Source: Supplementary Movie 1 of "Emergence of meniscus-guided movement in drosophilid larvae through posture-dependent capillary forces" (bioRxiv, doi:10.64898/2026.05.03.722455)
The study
The authors place larvae of several drosophilid fly species on water, film their behaviour at the air-water interface, and compare the species. They also study the body postures and physical forces involved.

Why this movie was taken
It is part of the basic description of one species, Scaptodrosophila dorsocentralis (strain IR-J02), on still water. A third-instar larva, rinsed and dried, is put on the water surface with a paintbrush about 1.5 cm from a Zelkova serrata tree branch (2 cm diameter), which stands half-submerged in tap water in a 5 cm glass chamber. The water surface curves upward where it meets the branch. No anaesthetic is mentioned for this movie. View from above (dorsal) through a stereomicroscope with a camera; single panel, no fluorescent marker or dye. The branch is the brown-orange object at upper left; the larva is the pale elongated body on the dark water. Trials in this assay were recorded for 5 min; frame interval and playback speed of this movie are not stated, and no clock or scale bar is visible in the frames examined.

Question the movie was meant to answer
What does a larva of this species do when placed on still water near an object, in terms of body posture and position over time?

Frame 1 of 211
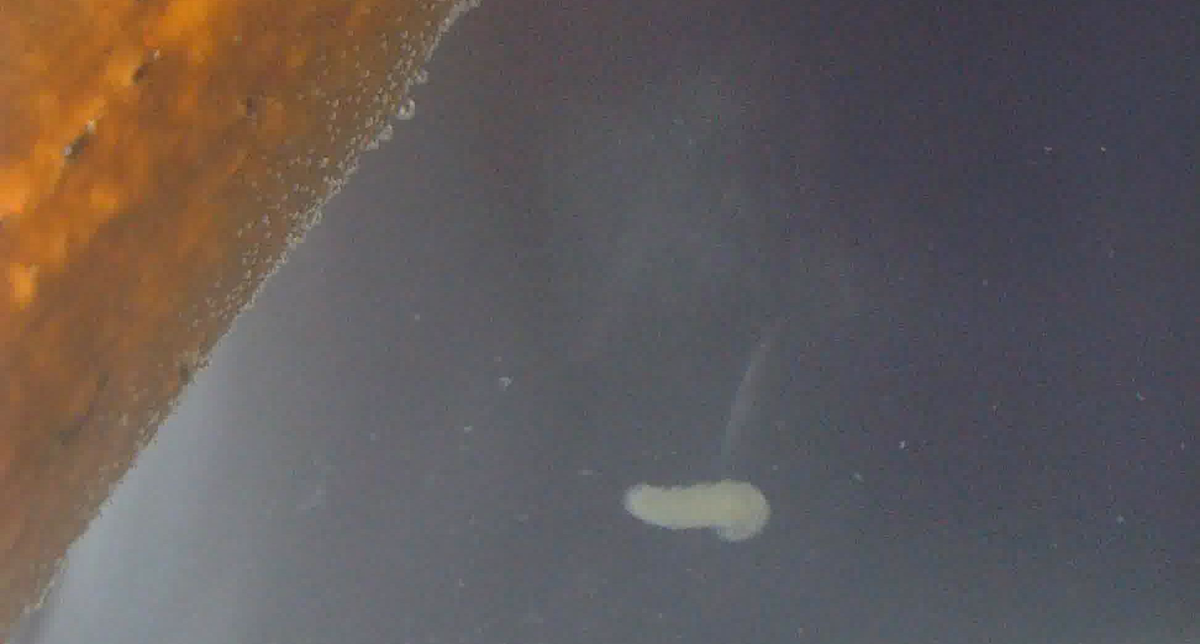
The animal is a legless third-instar fly larva held at the air-water interface, where it has little to push against. In related *Drosophila* larvae, segmental body-wall muscles squeeze a fluid-filled body. Waves of contraction drive crawling, and one-sided contraction bends the body, but useful travel also needs grip from the ventral cuticle and mouth hooks. *D. melanogaster* larvae floated in dense sugar solution still make crawling waves, but fewer of them [PMC9199175]. On water that grip is largely lost, while surface tension can support a small body. Keeping the posterior spiracles in air would also allow breathing.

The wetted branch adds a second element, because water climbs its side as a meniscus. Other work on small water-walking animals shows that holding a fixed posture can distort the interface and let capillary force move the body without limb strokes [PMC8004620]. The movie tests whether this larva wriggles, drifts, sinks or holds a posture, and whether its position changes with it.

At this moment the larva lies on open water, about three times its visible, folded length from the branch, which is probably less than two uncurled body lengths. One end is bent sharply to the side while the other points broadly toward the branch, so its muscles are probably active. I cannot yet tell head from tail, or dorsal arching from sideways bending, and a single frame shows no motion.

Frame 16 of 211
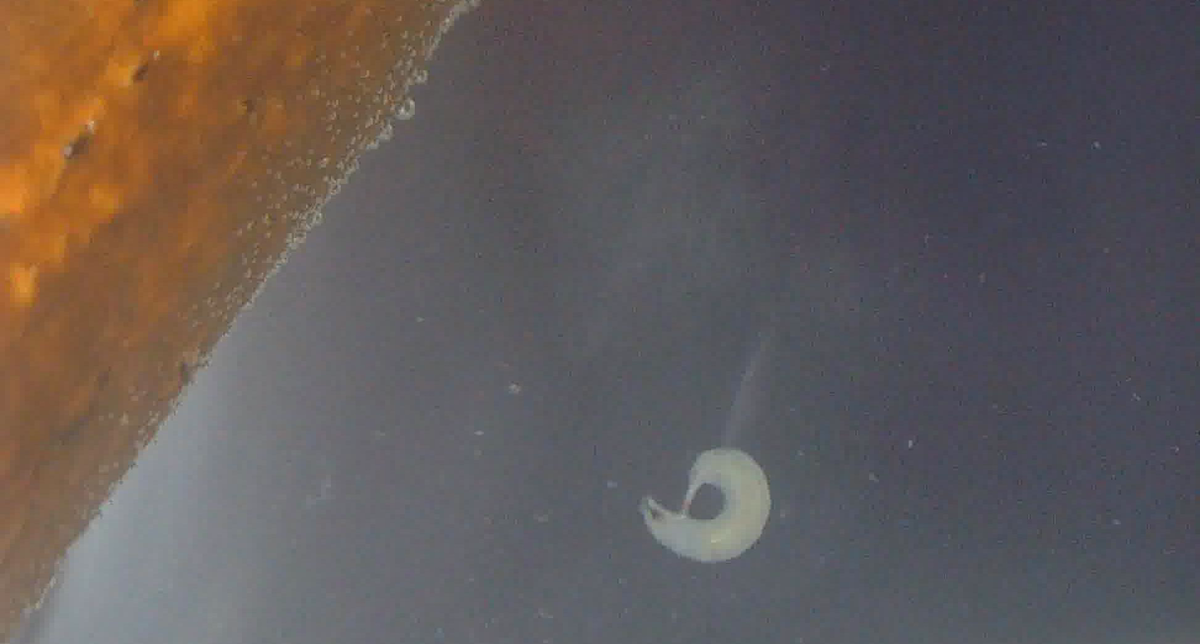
The larva is folding itself into a tight C and, in doing so, turning its head toward the branch. The end that was tucked under the body swings out within the first seven or so frames and comes to lie on the branch side. It is broad and translucent, with a dark patch inside that fits the mouth hooks and pharyngeal skeleton of a fly larva, so it is almost certainly the head. The end that first pointed toward the branch swings round to the far side and shows itself as the rear. Strong contraction along one flank would produce such a fold. The C is then held with little change until the last few frames, when a slender tail stalk extends from the rear across to the flank just behind the head, almost closing a ring. Fluid pressure pushing out the telescoping last segments, which carry the posterior spiracles, would do this.

The larva has hardly shifted on the water, so this bending is not yet moving it toward the branch. The tail could be touching the flank, or it could be reaching up to the surface above it, since a top view collapses the two. Overlap is more likely than a jumper's grip, because the mouthparts are at the other end. The fold itself could be a sideways bend or a partly vertical one.

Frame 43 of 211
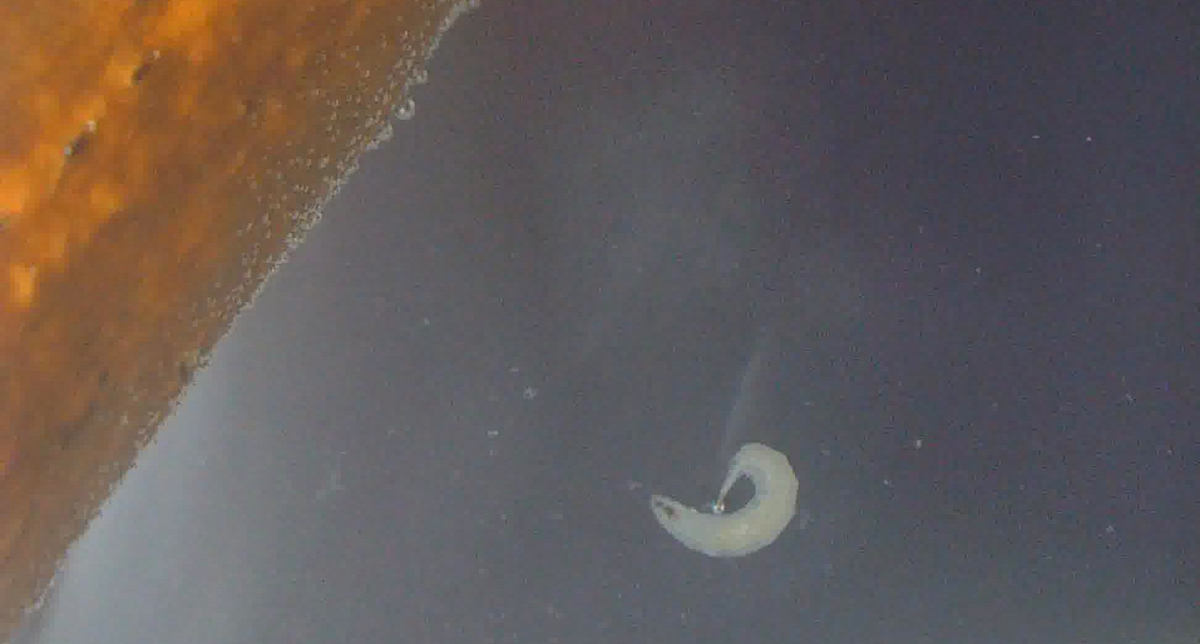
The larva is settling into a held posture: it keeps the curl while its slender, orange-brown tail tip stays stretched across the inner side of the C. Seen from above, the tip first meets the flank just behind the head, then sits gradually farther back as the C lengthens and loosens a little. The two pale lobes at the head tip stay free and draw together by the end around the dark mouthparts.

A bright bead appears at the tail tip in the second half of the interval and grows clearer. In a side view of the same species, the tail stalk rises to the water surface and the body hangs from it, so the apparent contact with the flank is probably overlap, and the tip is probably fixed to the interface. The bead could then be air held at the posterior spiracles or light reflected from a dimple in the surface. In mosquito larvae, water-repellent lobes around the spiracle hold the breathing siphon at the surface in a comparable way [PMC5316934].

The larva gains no ground on the branch. It slips away from it by about a sixth of its curled width, then stalls. Nearby specks move the same way while distant ones do not, so a local disturbance of the water, perhaps from the earlier folding, explains this better than a current through the whole dish.

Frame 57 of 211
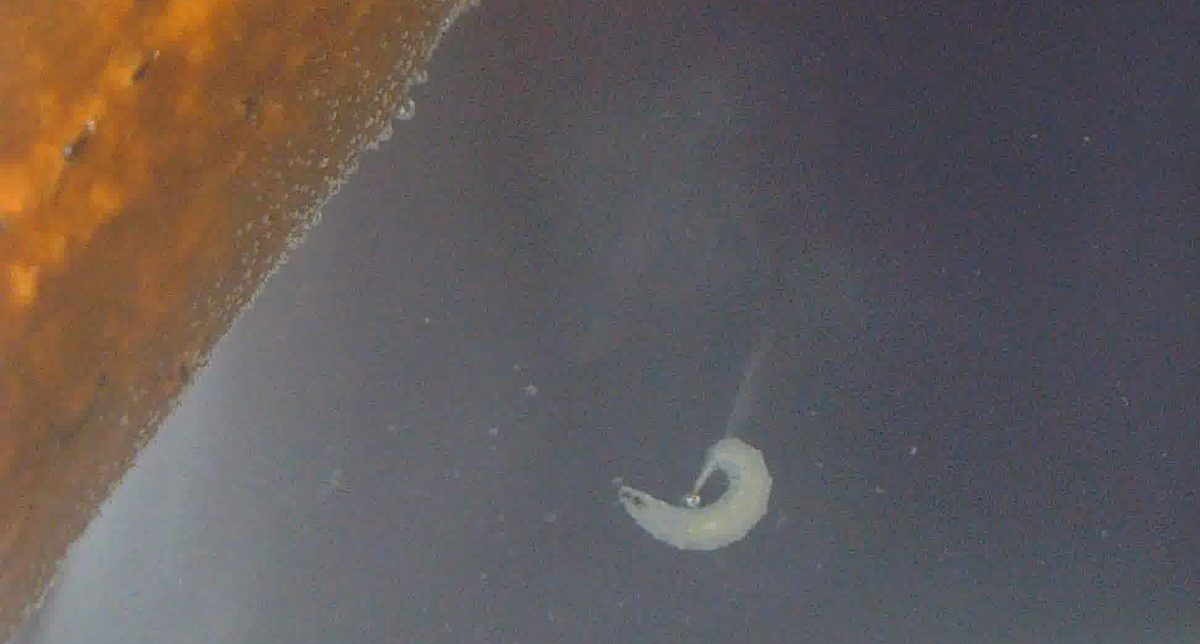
The larva is now travelling across the water, head first and broadly toward the branch, without visible strokes. It holds almost the same C throughout, with the slender tail still stretched across the inner side. No bending cycle or body-length wave accompanies the glide, so swimming or crawling is an unlikely source of thrust. Speed builds from about 1% to nearly 2% of the curled width per frame, so something is pulling harder as it goes.

Distant floating specks barely move, so a current through the whole dish does not explain the travel. One speck just ahead of the head advances with the larva, and one just behind keeps up almost fully, so water next to the body is moving too. A held posture that deforms the water surface could let the branch's meniscus draw the animal in. Floating bodies are attracted to a wall when both tilt the surface the same way, and repelled when they tilt it oppositely [PMC8004620]. A raised head could supply the right sign here, as a side view of the same species shows the head tip up at the surface with the midbody hanging below. In this movie the vertical shape is hidden, so that remains a guess, and a local current could also act.

The bright bead stays at the tail tip as the body moves, as expected for air or a surface dimple carried with the spiracles.

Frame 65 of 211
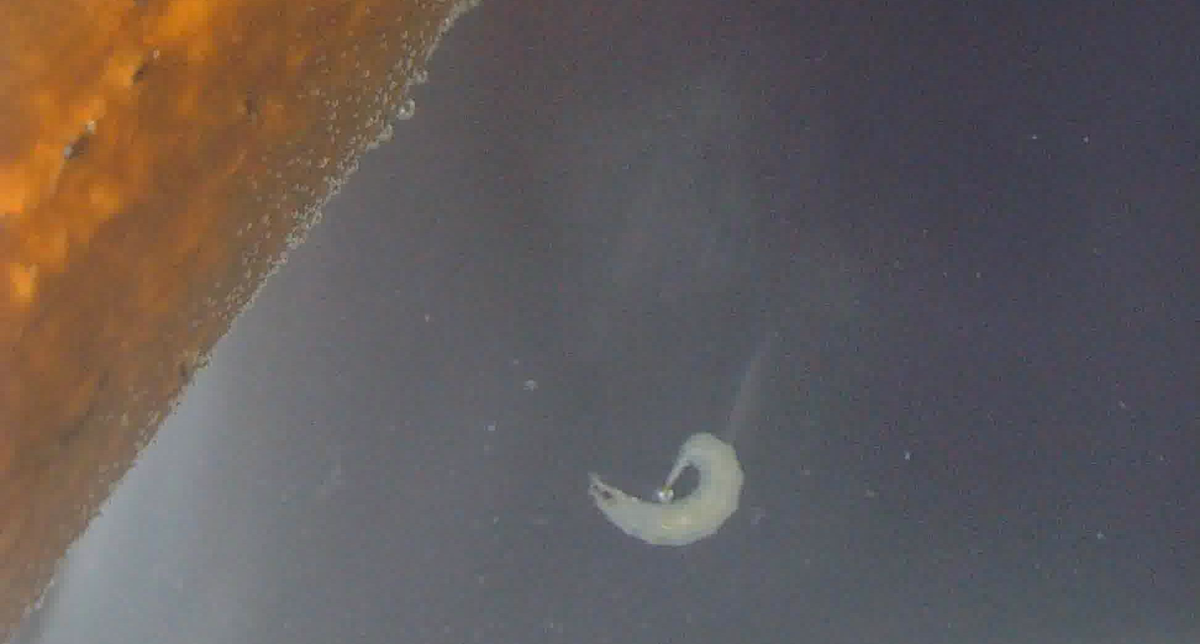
The larva keeps gliding head first toward the branch and is still gaining speed. It covers about a fifth of the curled body's width, with steps that grow by roughly 60% from start to end. The C barely changes and the slender tail stays stretched across its inner side, so the body-wall muscles seem to hold a posture rather than power strokes.

Specks well ahead stay almost still, and distant ones creep only slightly. One faint speck close behind keeps up for about four-fifths of the distance, so the larva drags nearby surface water along. A bulk drift should not speed up in this way while the rest of the water stays put, so the pattern fits capillary attraction to the meniscus better. The path runs obliquely to the nearest bark, at roughly 25-30 degrees to the shortest route, so a weak local current or the asymmetric body may also steer it.

The bead travels with the tail tip at unchanged size, as air held at the spiracles or a dimple in the surface would. I see no sign of a secretion spreading from it, although a clear surface film would be invisible here.

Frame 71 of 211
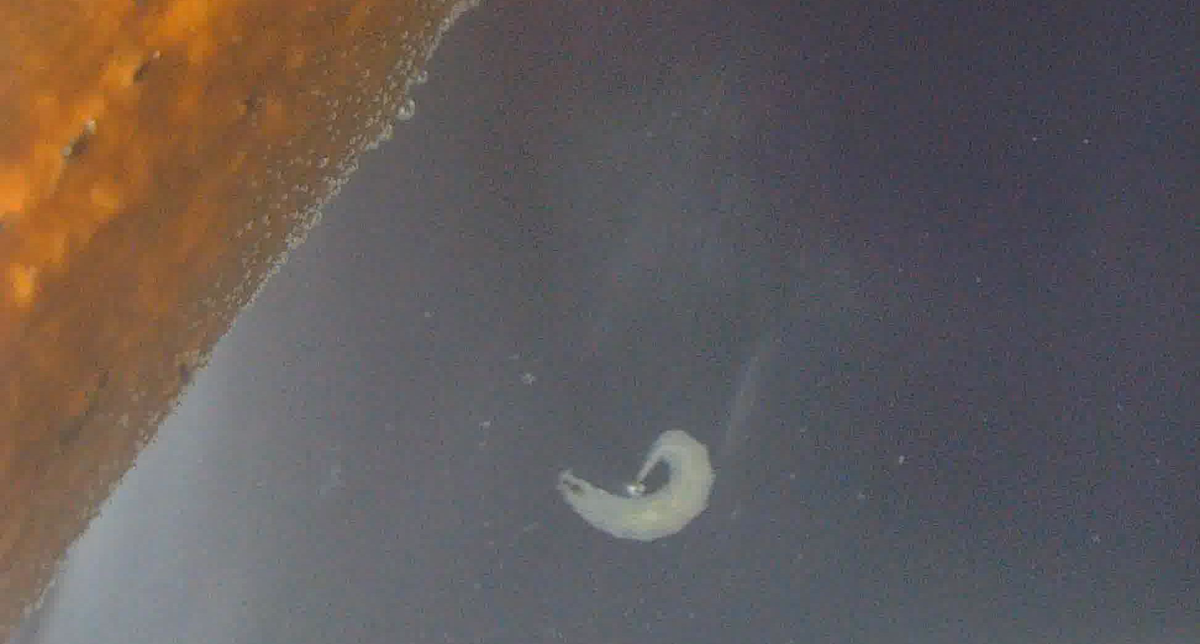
The larva is still being drawn head first toward the branch by something other than strokes, and faster: it covers about a fifth of its curled width again, but in six frames rather than eight. The C, the tail stretched across it and the bead stay essentially unchanged, so the muscles appear to hold the body still while an outside force moves it. Smooth acceleration on approach would fit capillary attraction, since the meniscus steepens toward the bark.

The nearby specks help separate the causes. One just behind keeps up for about three-quarters of the distance, others farther back follow less, and those ahead shift only slightly, mostly to the side. That looks more like water disturbed by a moving body than a current carrying it. A surfactant released by the animal would probably push specks outward on all sides, so those trailing specks weaken that idea. The path remains oblique to the bark, so a weak current could still contribute.

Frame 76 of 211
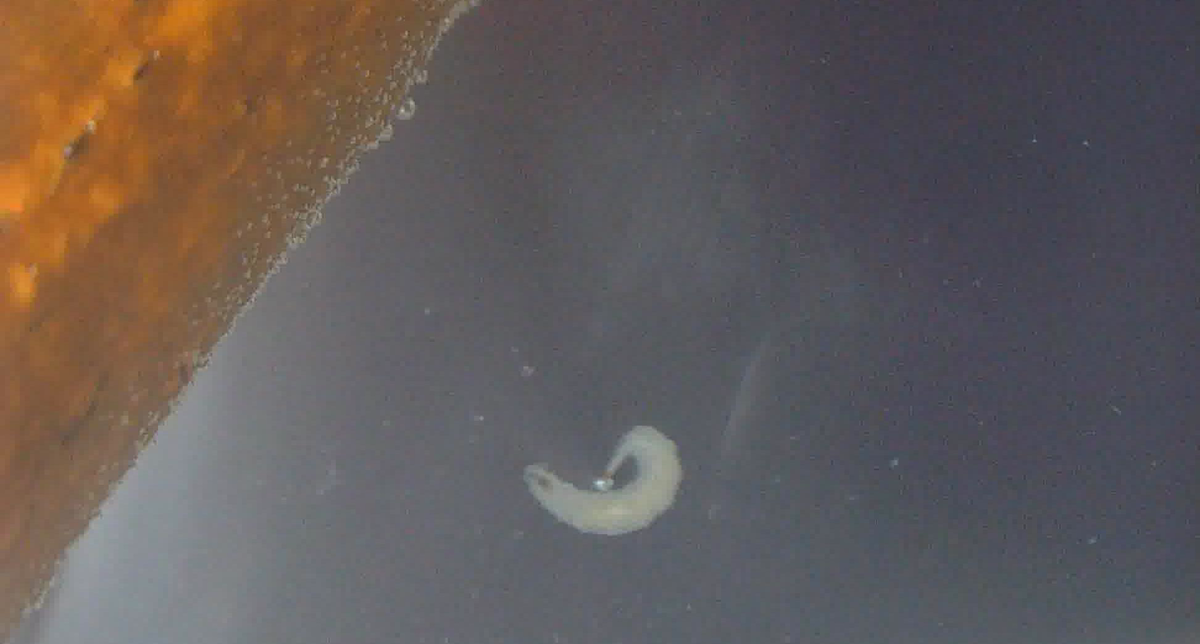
The larva is still being carried head first by an outside pull, and the pull is growing. It again covers about a fifth of its curled width, now in five frames rather than six, without a stroke or a change in the C. A meniscus on water fades over a few millimetres, so a body with a fixed posture should speed up progressively as it nears the branch, with drag setting its speed. This gain fits that expectation but does not prove it.

The speck close behind still follows for about three-quarters of the distance, while farther ones barely move and those ahead edge aside, as expected around a body pulling through water.

The pale lobes at the head tip close from an open notch into a rim around the dark mouthparts. This may be the head retracting slightly, or a change in how its tip meets the water surface. The slender tail stays across the C with its bead.

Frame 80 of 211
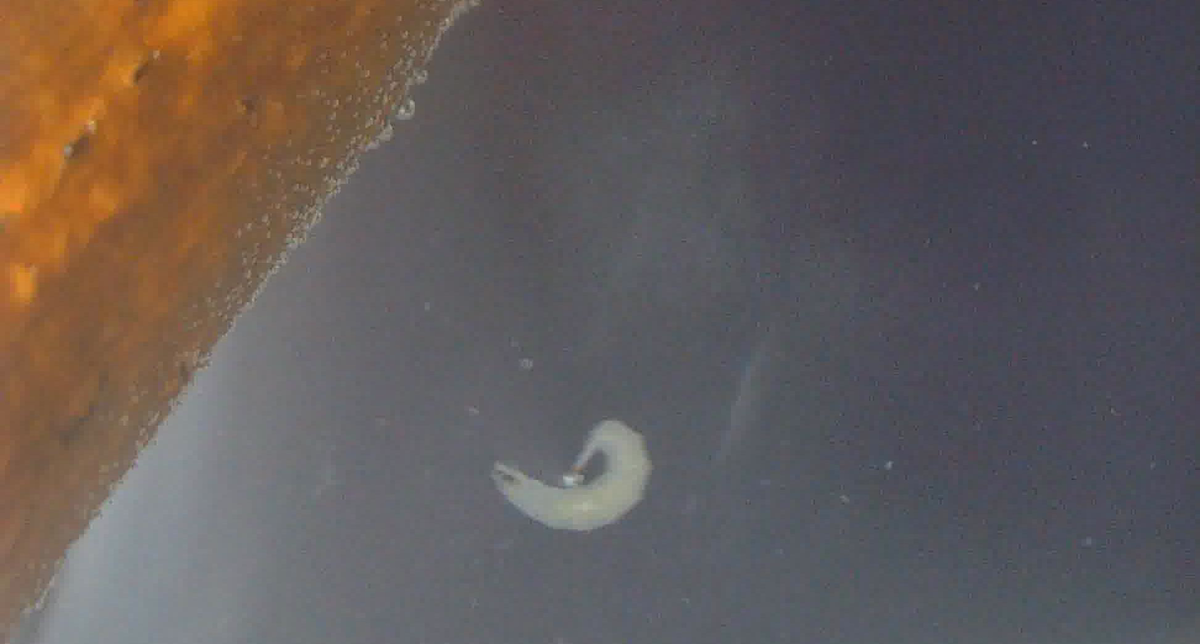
The larva is still being drawn head first toward the branch in a fixed C. It again covers about a fifth of its curled width, now in four frames rather than five, with each step slightly longer than the one before. Repeated small gains without any stroke strengthen the case for a pull that grows nearer the branch, as capillary attraction would.

The speck close behind follows for about two-thirds of the distance, a little less than before, so the larva is slowly leaving its own dragged water behind. Distant specks creep only slightly, and those ahead still edge aside.

The lobes at the head tip part again within one frame and stay open around the dark mouthparts, so the rim I described was only brief. Local muscles of the head or a changed water line could reopen them. The glide does not visibly change with this opening, so it is probably not the source of thrust.

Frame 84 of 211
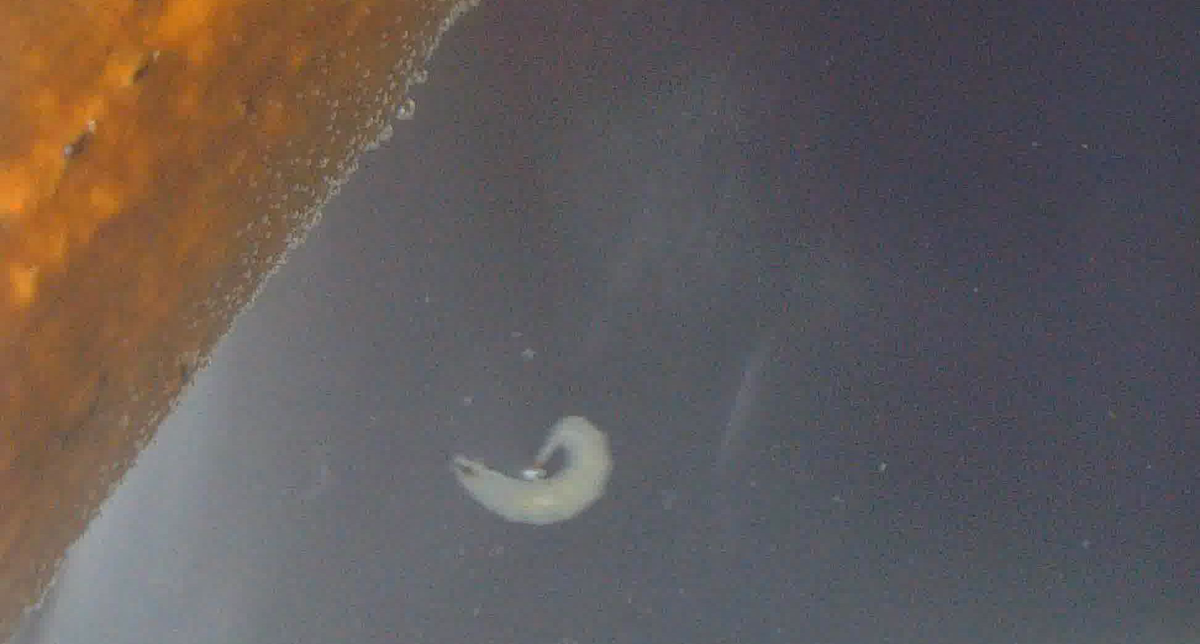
The larva is still being drawn head first toward the branch without a stroke, and the pull has grown again: it covers about a quarter of its curled width in four frames, up from about a fifth over the same number, and each single-frame step is longer than the last. Steady tension in the body-wall muscles would be enough to hold the C, which neither opens nor rotates, while the outside force does the moving.

A faint speck close behind follows for just over half the distance. Far specks barely move, and those ahead shift mainly sideways to the path, so the larva is travelling relative to the surrounding water. Capillary attraction to the meniscus remains the best fit, although the oblique path leaves room for a weak current.

The lobes at the head tip stay apart. The bead at the tail tip flattens slightly along the flank, perhaps only because its reflection changes as the larva tilts.

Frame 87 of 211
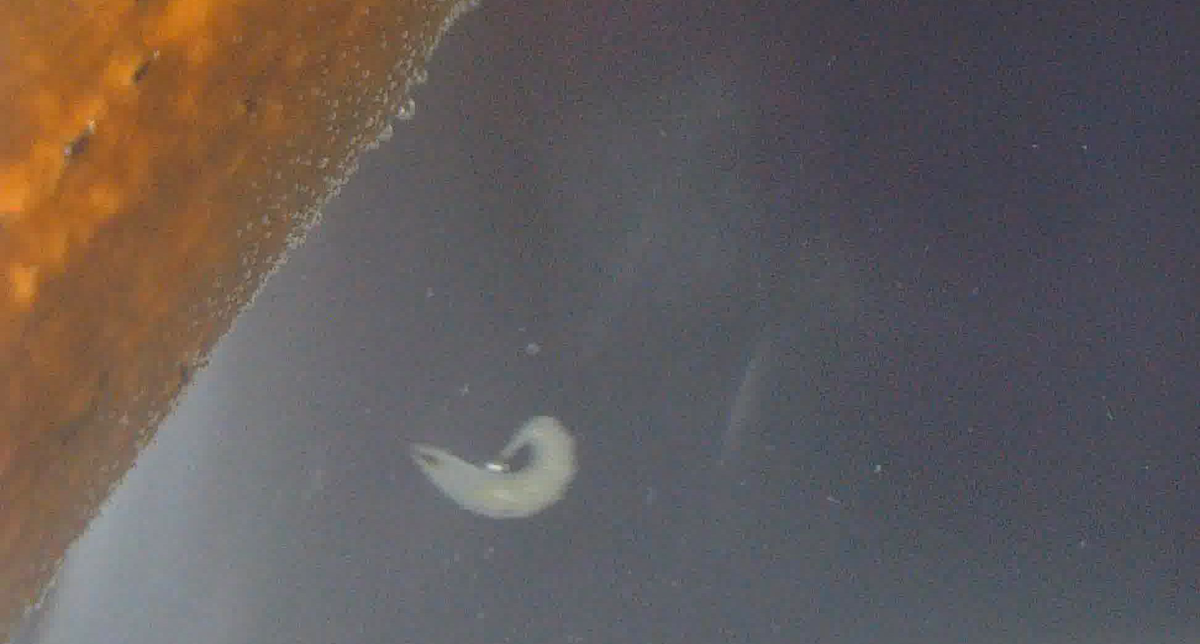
The larva is being pulled toward the branch faster again, and its head half is now reaching a little ahead. The rounded bend covers just over a fifth of its curled width in only three frames, while the head tip gains slightly more. As a result, the C lengthens by about 5% and its head end swings slightly outward. The change may be a slight relaxation of the inner flank muscles or a stretching of the anterior segments, although tilting on a steepening surface or blur along the path could look similar from above. It is too slight and smooth to be a propulsive stroke.

A speck close behind follows for about half the distance, far ones creep only a little, and those ahead move aside. This still favours a capillary pull that grows toward the meniscus over a carrying current.

The lobes at the head tip draw together into a point around the dark mouthparts again, yet the glide continues. The slender tail and its bead stay across the C.

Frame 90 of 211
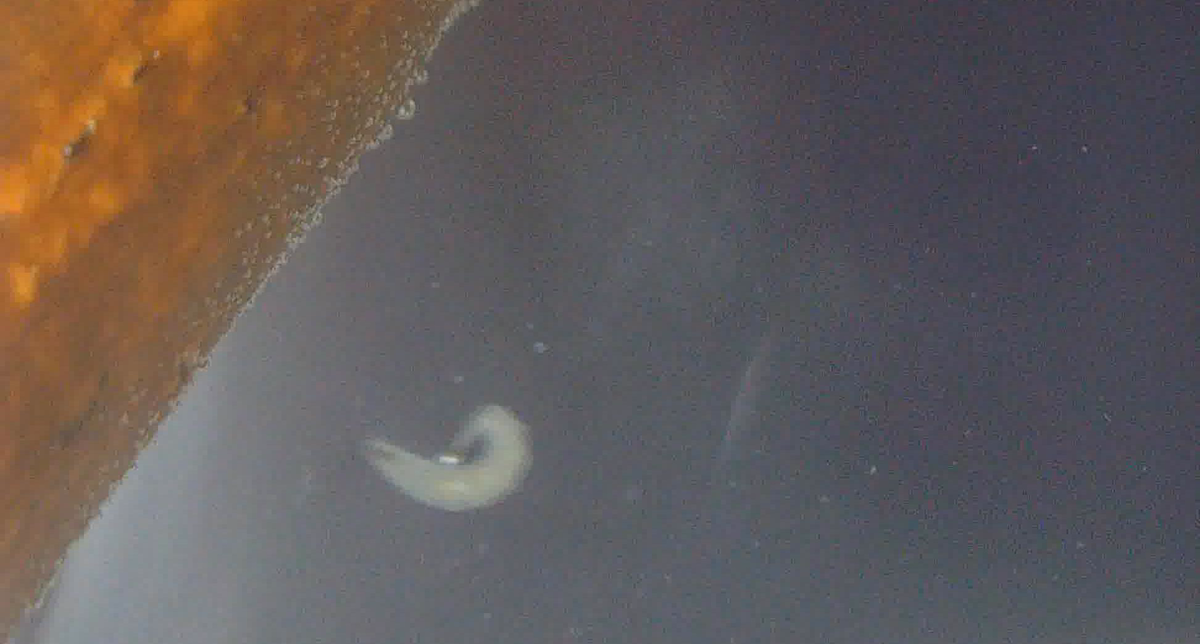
The larva is still being drawn head first toward the branch without a stroke, and faster again: it covers about three-tenths of its curled width in three frames, up from just over a fifth. The head and rounded bend now advance by almost the same distance, so the slight stretching I noted earlier has not clearly continued. The body wall seems to hold the C passively or by steady muscle tension while the pull grows, as expected for capillary attraction up a steepening meniscus.

The surrounding water gives clearer support. The nearest speck behind follows for only about two-fifths of the distance, while one on the open side of the C moves slightly the opposite way and another is pushed aside. Such return flow fits a body moving through water better than a current carrying it.

The bead stays at the tail tip. The head tip is too blurred by motion to tell whether its lobes have reopened.

